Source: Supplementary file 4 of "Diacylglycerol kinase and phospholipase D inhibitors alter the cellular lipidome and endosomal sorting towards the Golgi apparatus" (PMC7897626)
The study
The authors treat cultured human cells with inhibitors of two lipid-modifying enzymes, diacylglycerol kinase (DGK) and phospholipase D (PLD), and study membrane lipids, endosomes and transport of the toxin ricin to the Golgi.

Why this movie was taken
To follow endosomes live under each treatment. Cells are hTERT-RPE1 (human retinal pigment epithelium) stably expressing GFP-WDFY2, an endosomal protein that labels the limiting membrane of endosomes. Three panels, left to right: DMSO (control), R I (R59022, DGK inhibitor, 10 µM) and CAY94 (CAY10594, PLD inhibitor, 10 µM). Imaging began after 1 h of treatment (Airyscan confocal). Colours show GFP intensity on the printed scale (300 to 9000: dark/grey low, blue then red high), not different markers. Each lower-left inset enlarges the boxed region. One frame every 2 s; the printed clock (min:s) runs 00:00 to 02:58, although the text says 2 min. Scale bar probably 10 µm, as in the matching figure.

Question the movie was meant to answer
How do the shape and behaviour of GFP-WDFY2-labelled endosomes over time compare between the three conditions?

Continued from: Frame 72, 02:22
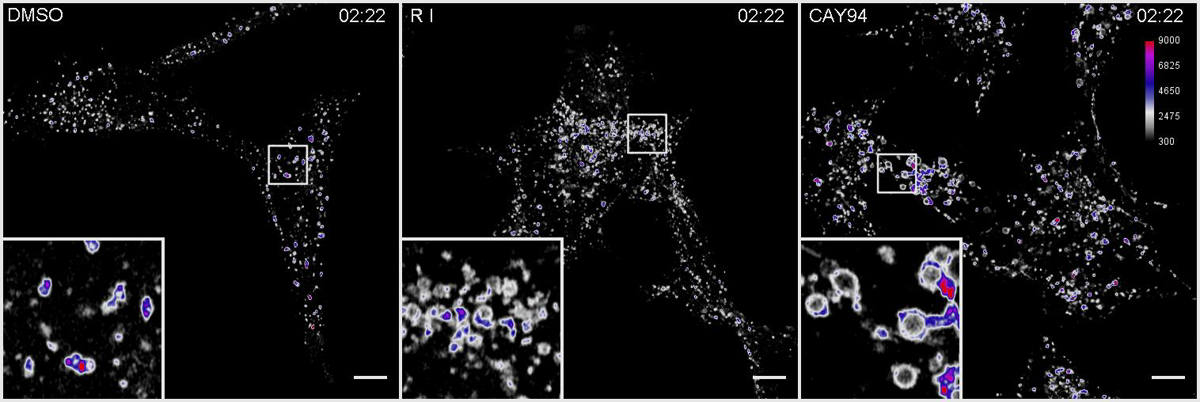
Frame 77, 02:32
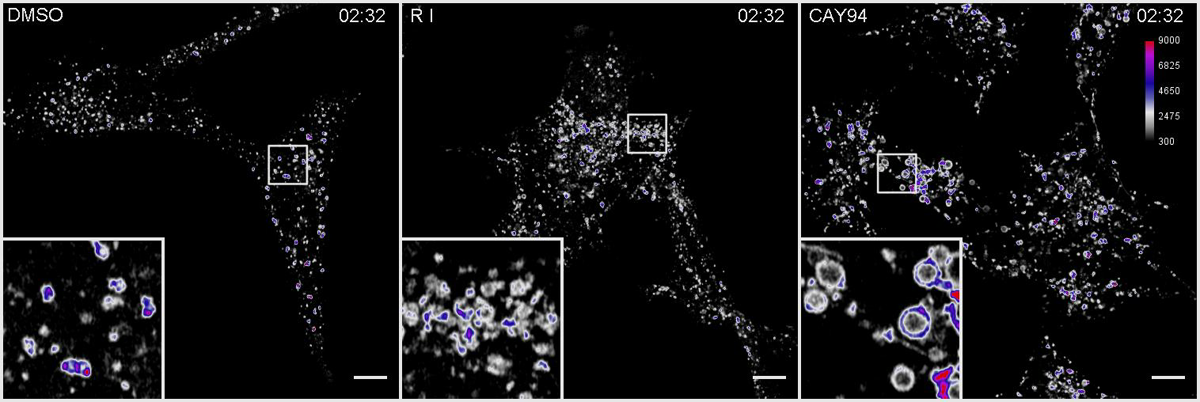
The central CAY10594 sphere appears to lose its long-lived projection, a good sign that a swollen endosome can shed membrane under PLD inhibition. The projection thins from 02:24, its link to the sphere fades by 02:26, and WDFY2 is left in fragments beside the neighbouring body, with a widening gap by 02:32. Scission is likely, but the sphere's rim brightens and evens out, so some membrane probably flowed back and retraction may account for part of the loss. Its diameter barely changes. The upper sphere's knob moves outward on a narrowing neck, still attached.

The larger ring's bud also divides: a small vesicle separates at 02:26, leaving a WDFY2-rich point on the rim, and the gap widens to 1–2 µm, mostly because the ring itself moves off. The older carrier grows a fine thread of about 4 µm past the central sphere, probably along a microtubule. The thread that slid in at 02:18 now lies several micrometres long across the two rings, probably another tubular carrier passing by.

The control chain stretches into a row of beads, and R59022 endosomes keep regrouping without swelling.

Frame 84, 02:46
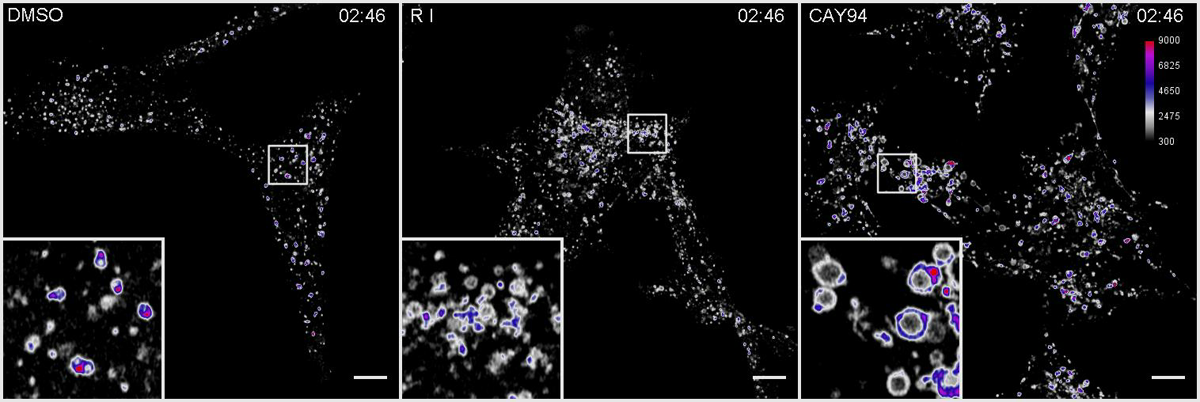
Under DGK inhibition, WDFY2-rich membrane remains concentrated in irregular domains that remodel beside small endosomes, rather than spreading evenly around them. In R59022, an elongated profile next to a ring broadens after 02:40 and looks branched by 02:46. Meanwhile, a lower body divides, rejoins by about 02:42 and partly separates again. Branching tubules could do this, but so could vesicles docking in the crowd. The nearby rings are dimmer, keep clear lumens and, at under 1 µm across, stay smaller than the CAY10594 spheres.

In CAY10594, the upper sphere's outward knob remains a distinct WDFY2-rich body about 2 µm from the sphere's centre. Its link to the rim weakens after 02:40 and is nearly gone by 02:46, so slow release is likely, though a neighbour that had only docked would look similar. Meanwhile a new WDFY2-rich mass gathers on the rim from 02:38, so the domain is renewed rather than simply recoiled. The central sphere briefly gathers a WDFY2 cap at 02:34, then redistributes it without regrowing its long projection. The carrier's thread fades. The thread lying across the two rings passes beyond the larger one by 02:42–02:44 and is no longer clear by 02:46. None of the spheres shrinks noticeably.

The control bead row gathers into a compact, patchy body by 02:40, another reversible rearrangement.

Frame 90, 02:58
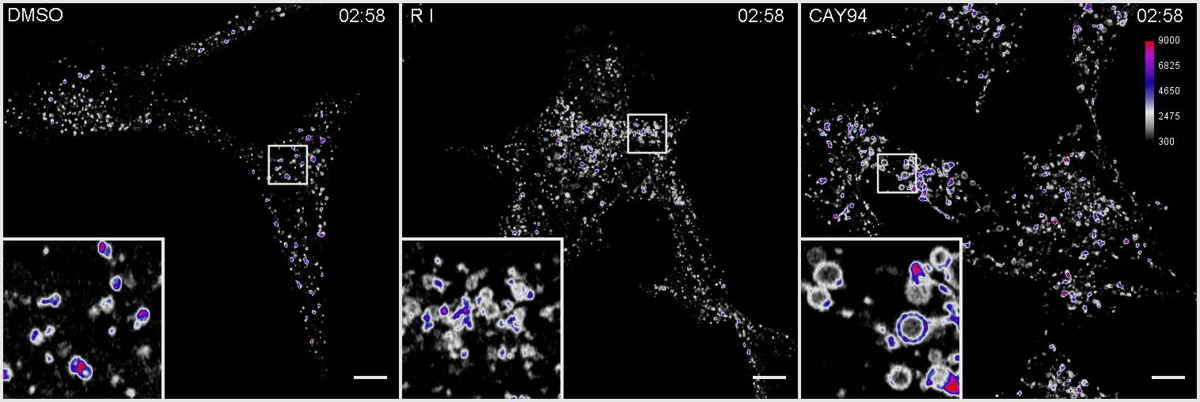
Membrane drawn out of a swollen CAY10594 endosome keeps remodelling without clear release. The upper sphere's WDFY2-rich mass stretches toward a neighbouring ring by 02:50, reaches close to it at 02:54, then gathers into a compact projection by 02:58 while the sphere's own rim dims. Motor pulling followed by lost tension could do this. The mass was therefore not simply reabsorbed after 02:46, though it could be a docked endosome, and focus may contribute to the dimming. The central sphere keeps its size and even rim, with a faint link to neighbouring membrane from 02:50. Faint branched membrane near the older carrier breaks into small pieces by 02:52, by fission or by vesicles separating.

Control endosomes still reshape, and R59022 profiles regroup, small and crowded.

Across the movie, large, stable spheres distinguish CAY10594, but tubulation, motility and probable scission continue there. Slow membrane release remains a guess: the swelling began before imaging, and few cells were followed.

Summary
Endosomes sort cargo by gathering membrane into domains and drawing these into tubules that can be cut off as carriers; in untreated cells of this line, vesicles pinch off WDFY2-positive tubules (PMC6599030). GFP-WDFY2 outlines this membrane. The differences between treatments were present at 00:00, after an hour of drug. Control endosomes stayed small, with rings under 1 µm; one tubule of 00:44–00:50 left a detached piece at 00:52, a cluster divided at 01:56, and chains and compact bodies interchanged. R59022 endosomes formed crowded, irregular and elongated profiles that pinched, bridged and regrouped (00:44–00:50, 02:40–02:46), their clear rings no larger than about 1 µm. In CAY10594, smooth spheres about 1.4–2 µm across persisted among many small endosomes. On the central sphere, a WDFY2 domain seen from 00:44 slid around the rim after 01:04 and became a thick projection by 01:34, whose link faded near 02:26, probably by scission with some retraction. The upper sphere's projection of 01:46 recoiled by 01:56; a later knob had nearly separated by 02:46. A thread at the lower sphere broke away at 01:24, and small carriers ran at about 1 µm/s. No large sphere visibly shrank or clearly fused. Motors probably supplied the pull, but neither microtubules nor motors were labelled.

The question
The movie answers this partly. Shape differs most clearly in CAY10594, where large, stable spheres are present at 00:00 and still there at 02:58. They gather mainly in and beside the boxed region; most endosomes in the other cells shown are small. R59022 endosomes remain small, irregular and crowded; some elongated profiles may be tubules, but crowding prevents a firm reading. Control endosomes are small and more separated, and also tubulate. Behaviour overlaps: all three remain mobile and remodel. CAY10594 spheres carry thick, long-lasting projections (01:34, 02:12), with probable but unproven release at 01:24, by 02:32 and by 02:46. Because enlargement preceded imaging, its cause is unseen. Few cells, one boxed region per condition and a single focal plane leave frequencies, tubule lifetimes and scission rates unmeasured.

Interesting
CAY10594 spheres keep their diameter while projections grow, recoil or separate. Spare membrane, replenishment or simply too small a loss could explain this. The observation is fairly sure, though the cause is a guess. Fast volumetric imaging with membrane and fluid-phase markers would measure area and volume together.

The central sphere's WDFY2 domain is lasting and mobile: it moves well over a third of the way round the rim between 01:04 and 01:34 before stretching out. The domain may drift in the membrane, be towed along a microtubule, or stay anchored while the endosome turns. The path is clear, but the cause is a guess. A second mark on the rim, with PI3P, retromer, actin and microtubule markers, would separate these.

One carrier meets several endosomes in turn. A vesicle docks near the smaller ring at 00:40, stands apart from 00:46, touches it again at 01:08 and leaves by 01:34; then a thread from the larger ring reaches it at 02:02. A shared microtubule route could bring them together, with or without membrane exchange. The sequence is fairly sure, exchange is not. Labelled microtubules, luminal cargo and photobleaching across the contacts would test it.

